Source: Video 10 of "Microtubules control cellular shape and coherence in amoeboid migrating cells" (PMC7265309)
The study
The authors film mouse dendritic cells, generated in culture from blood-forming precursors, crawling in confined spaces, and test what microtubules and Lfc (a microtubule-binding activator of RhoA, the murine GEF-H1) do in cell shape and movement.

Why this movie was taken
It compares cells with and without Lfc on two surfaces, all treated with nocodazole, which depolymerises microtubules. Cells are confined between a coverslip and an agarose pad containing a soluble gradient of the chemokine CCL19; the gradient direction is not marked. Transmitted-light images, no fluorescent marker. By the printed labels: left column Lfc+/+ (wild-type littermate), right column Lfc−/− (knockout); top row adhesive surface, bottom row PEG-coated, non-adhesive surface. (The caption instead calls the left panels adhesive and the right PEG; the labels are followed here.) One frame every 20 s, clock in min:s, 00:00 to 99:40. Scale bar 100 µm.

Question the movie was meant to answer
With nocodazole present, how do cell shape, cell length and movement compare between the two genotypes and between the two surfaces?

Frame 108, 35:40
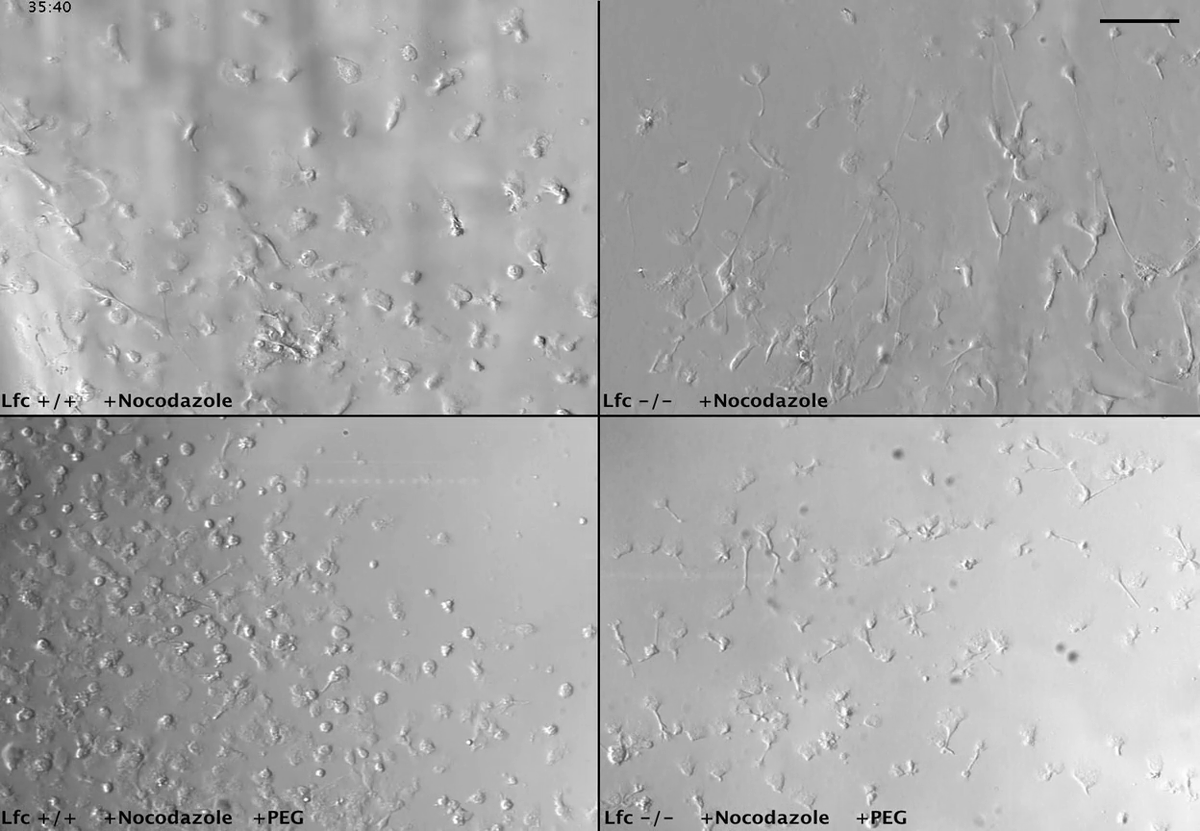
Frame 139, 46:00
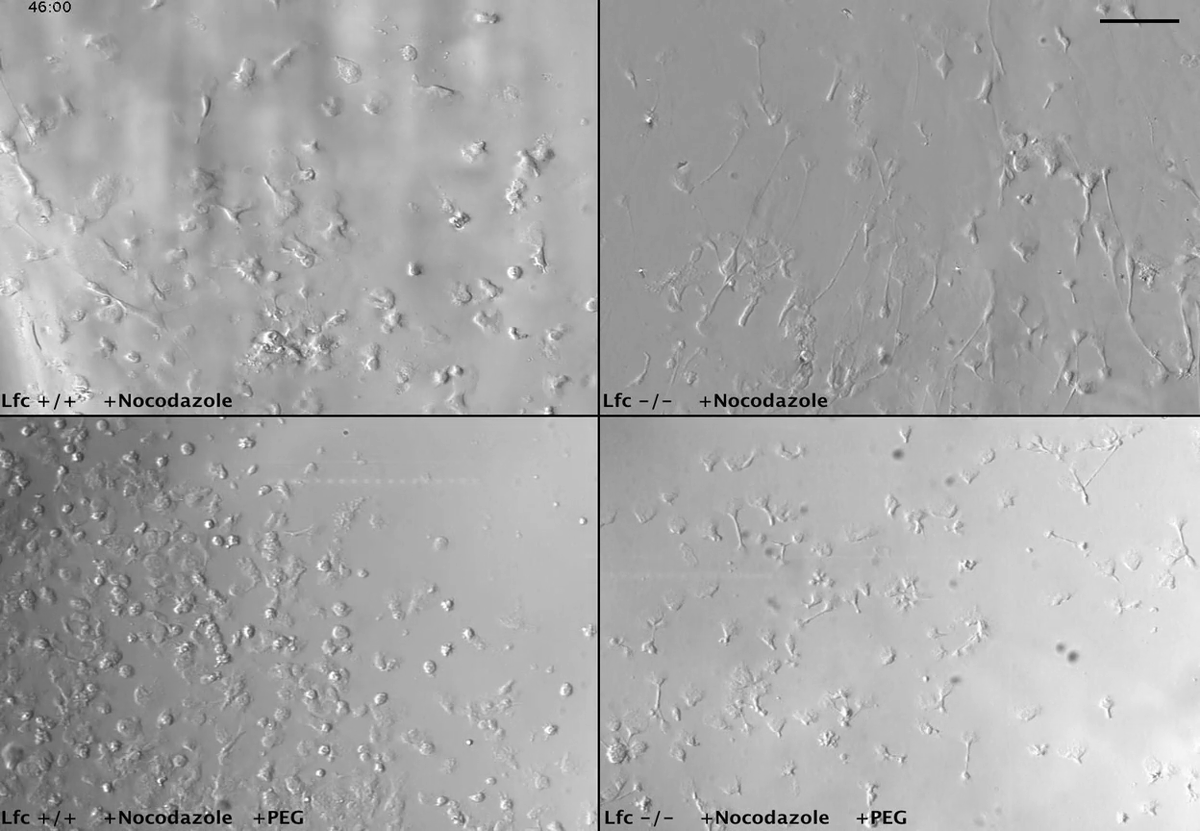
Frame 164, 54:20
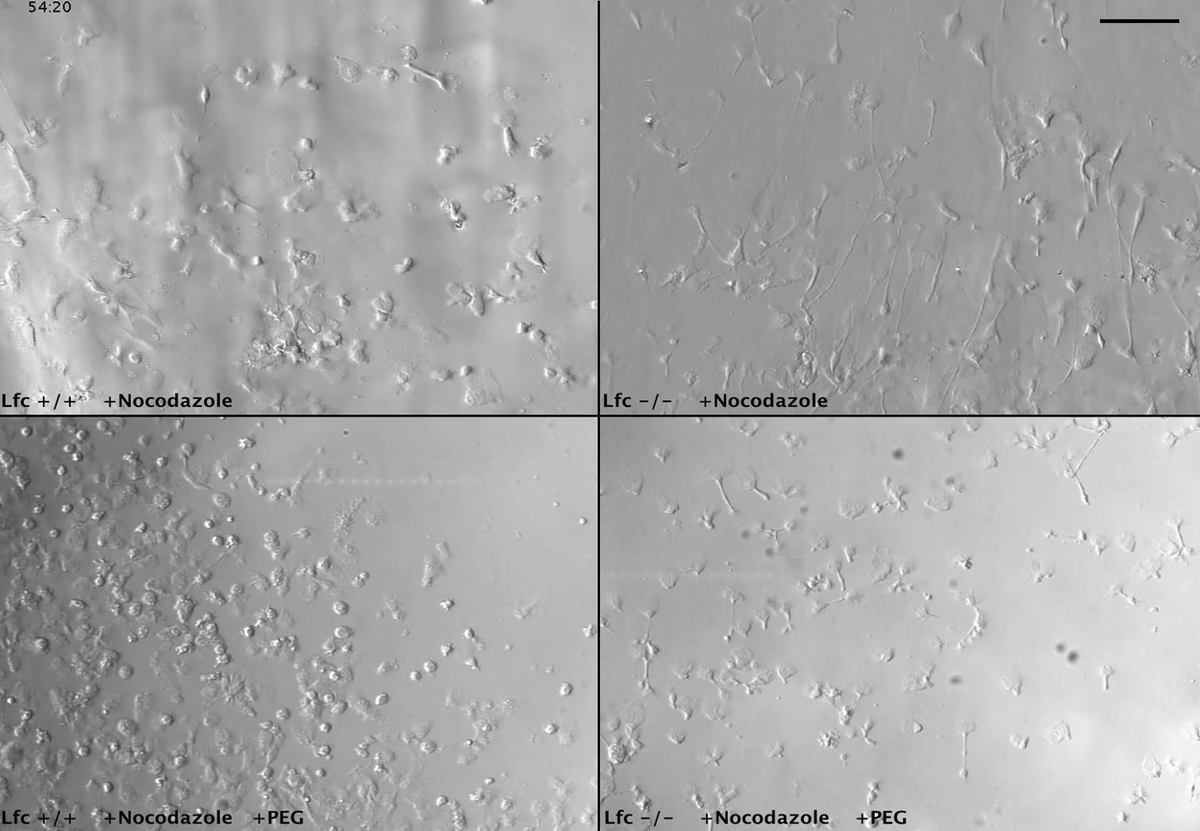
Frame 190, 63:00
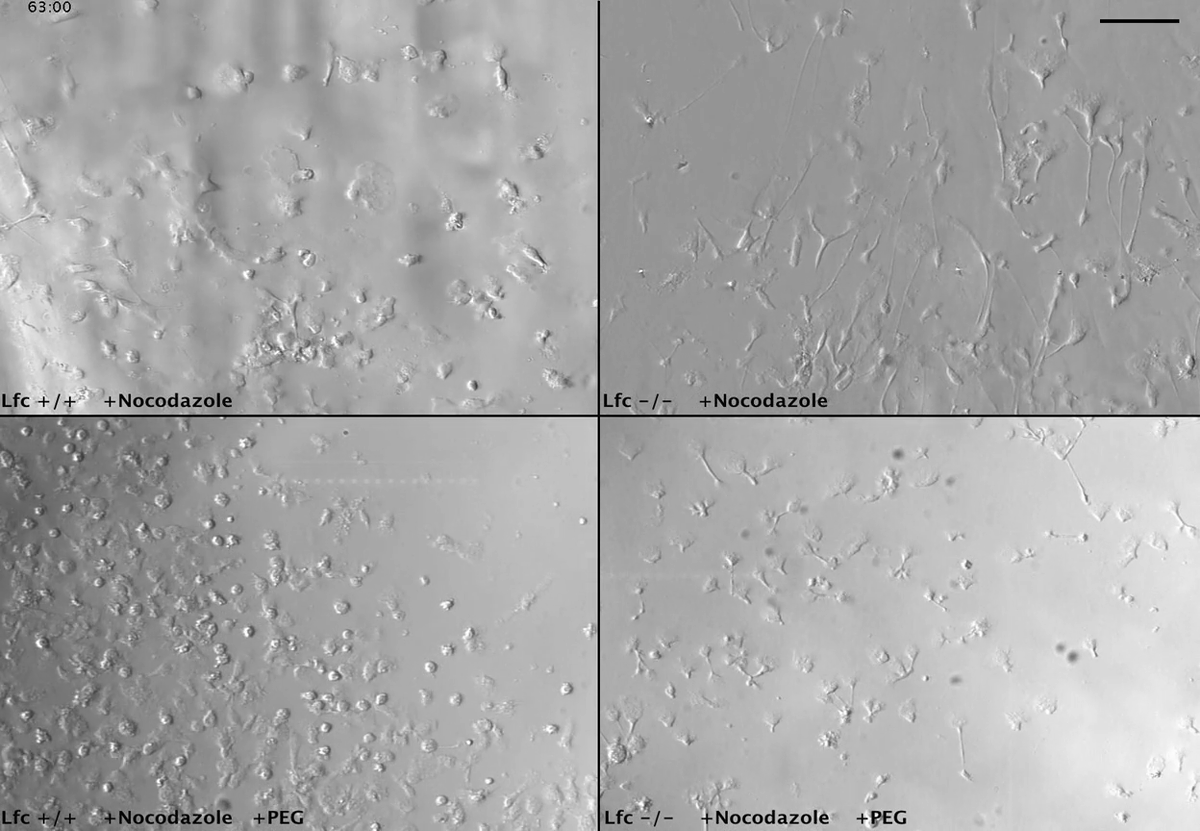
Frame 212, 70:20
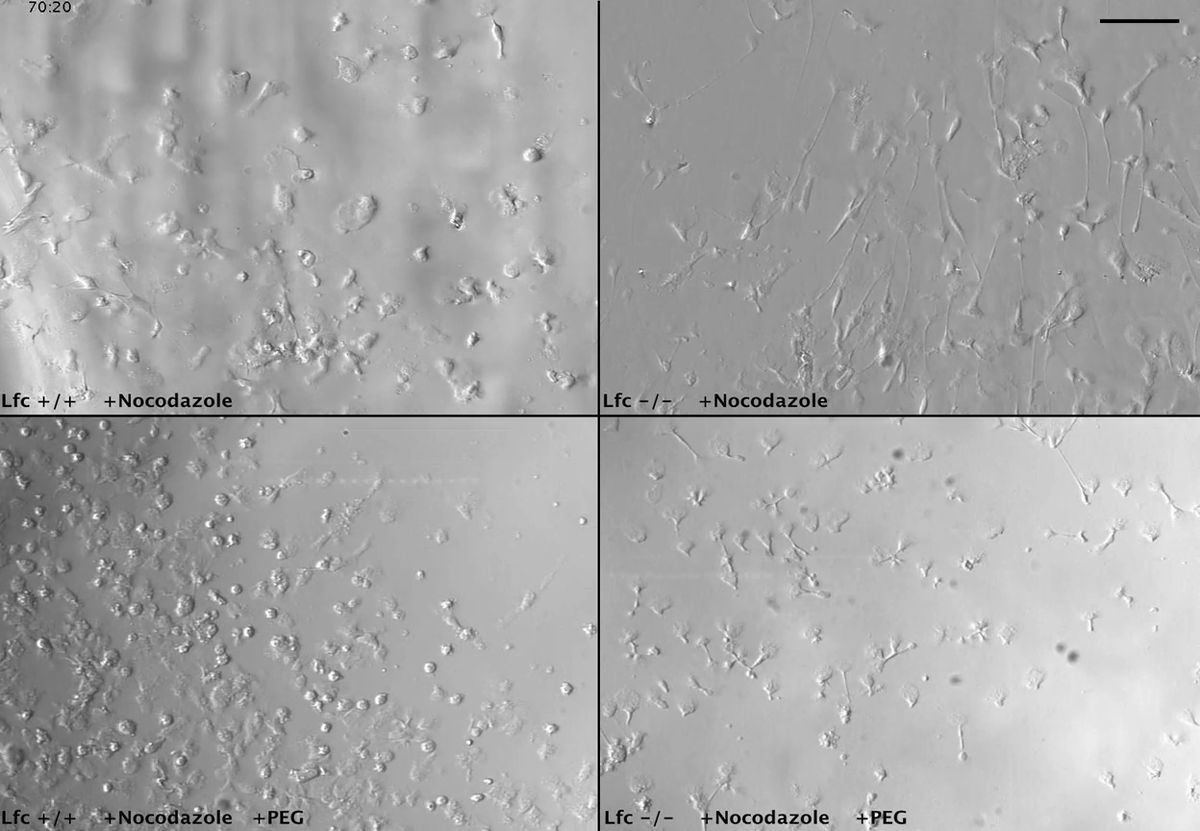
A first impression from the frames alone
A V of two taut knockout processes becomes a Y, as if the arms zip together from a fixed foot. At 34:00–42:40 two straight arms run from one foot to separate fronts. By 51:00 they meet above the foot, and a single shared stalk grows below a junction that keeps moving away while the foot stays put. The notes treat this as one stalk lengthening behind a branched front. Zipping is a different mechanism: two taut processes, from two cells or one divided cell, fuse or stick side by side, so the stalk lengthens without a new tail being pulled out. Physics supports this, because membrane tethers under tension that share an anchor tend to coalesce. Whether membranes actually fuse here is a guess.

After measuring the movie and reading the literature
A crawling cell hooks its neighbour's tail
In one event, a V of two thin cell processes did turn into a Y, but the pictures show one cell lying across another cell's anchored tail and moving along it, not two processes of one foot zipping together.

The deciding tests, two-colour membrane labels and cutting one arm, cannot be run on this movie, and the case rests on one event.

Dendritic cells lacking Lfc retract poorly, and some keep long thin tails anchored at a foot. The first reader saw two taut processes rising from one foot as a V, then a Y, and proposed zipping. The change of shape is real. It lies in the upper right of the Lfc−/− PEG panel; the foot stays within about a pixel from frame 150 to 300, and the stalk below the junction grows from about 15 to 97 µm between frames 128 and 236.

The arms do not share a foot. Before frame 95 the right-hand line is the tail of a separate cell lying to the right. That cell crawls to the stalk's foot by about frame 100. At frames 110-134 the figure is an X, with the newcomer's body to the left and its tail to the right of the stalk. In the three of fourteen frames where the left limb could be fitted, it meets the stalk within 1.5 pixels of the right limb; elsewhere the fit failed. The body then rides in the crotch as the junction rises.

Zipping also predicts that the stalk gains the second arm as the junction passes. At fixed rows it does not: mean contrast is 87 before and 89 after at rows 485-490, and 62 before and 50 after at rows 478-484. Against this, just below the junction at frame 154 the stalk was stronger, 78, than the left arm had been, 53; later it fell to 16. So brief side-by-side contact near the vertex is possible, and thinning is not uniform. The left arm above the junction fades and its group later has a free tip, which the first reader named as a refutation.

Two further crossings were picked by eye. In one the cell comes away intact by frame 180; in the other the lines draw together into a bundle. Neither grows a stem. No rate, and no comparison with wild type or surface, was measured. The two other movies opened have no comparable scene.

The paper plots single-cell lengths and uses entanglement for protrusions caught on obstacles; its Figs 6, 7, S1, S2, S4 and S5 show no cell caught on another. Axon zippering is the nearest process and separates zippers from crossings.

What is left as new is small: one cell apparently caught on another's tail. That it is held by wrapping, that the lines are under tension, and that Lfc matters here are inferences.

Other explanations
1. Zipping or fusion of two arms with a shared anchor, about 8%. For: moving three-way vertex, fixed foot, straight arms, stronger stalk just below the junction at frame 154, a second crossing whose lines draw together. Against: no shared origin, an X with a limb beyond the stalk, a cell body at the vertex, no contrast step at rows 478-490, loss of the left arm. A brief local side-by-side contact near the vertex is not excluded.
2. One tail lengthening behind a branched front (the notes), about 8% as a full account. For: the late phase, frames 190-236, looks like one stalk drawn out. Against: the branch is made by a second cell arriving. Its late part is kept in the best explanation.
3. Overlap in projection without contact, about 4%. Against: the line bends at the crossing in the 3 fitted frames and the cell travels with the vertex.
4. Drift or splicing: rejected for the motion. Focus change could affect contrast.

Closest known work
PMC7265309 (opened, source, nearest): same cells, failed retraction, long tails and entanglement with obstacles. Left as new: one event in which the obstacle is another cell's tail.
PMC5478281 (opened, nearest process): axon shafts zipper into Y vertices moving about 1 µm/min by tension and adhesion; it counts simple zippers (54%), entangled zippers (28%) and crossings (18%) in electron micrographs and says the two zipper types cannot be told apart by light microscopy. Same: moving vertex of taut lines. Differs: here a cell body rides at the vertex and the stalk does not gain contrast as the vertex passes.
PMC12456409 (not opened, abstract): dendritic cell rear contraction through RhoA and GEF-H1.
PMC4699001 (not opened, abstract): axon zippering model.

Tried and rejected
Pair of stalks at the left panel edge: two separate feet. Central Y: stem shortens, not a match. First crops at y 470 were mistaken for the divider; the event was re-read in full. Pad-texture centroid gave no clear track and the left-limb fit was poor in 11 of 14 frames. Fixed-row contrast above row 478 was unusable because the trace left the faint upper arm before the junction passed. Arm-angle force balance does not separate zipping from hooking and was not used. My earlier statement that both other crossings 'do not merge' is withdrawn: one comes free, in the other the lines draw together. My earlier statement that the stalk simply thins is narrowed because of the frame 154 value.

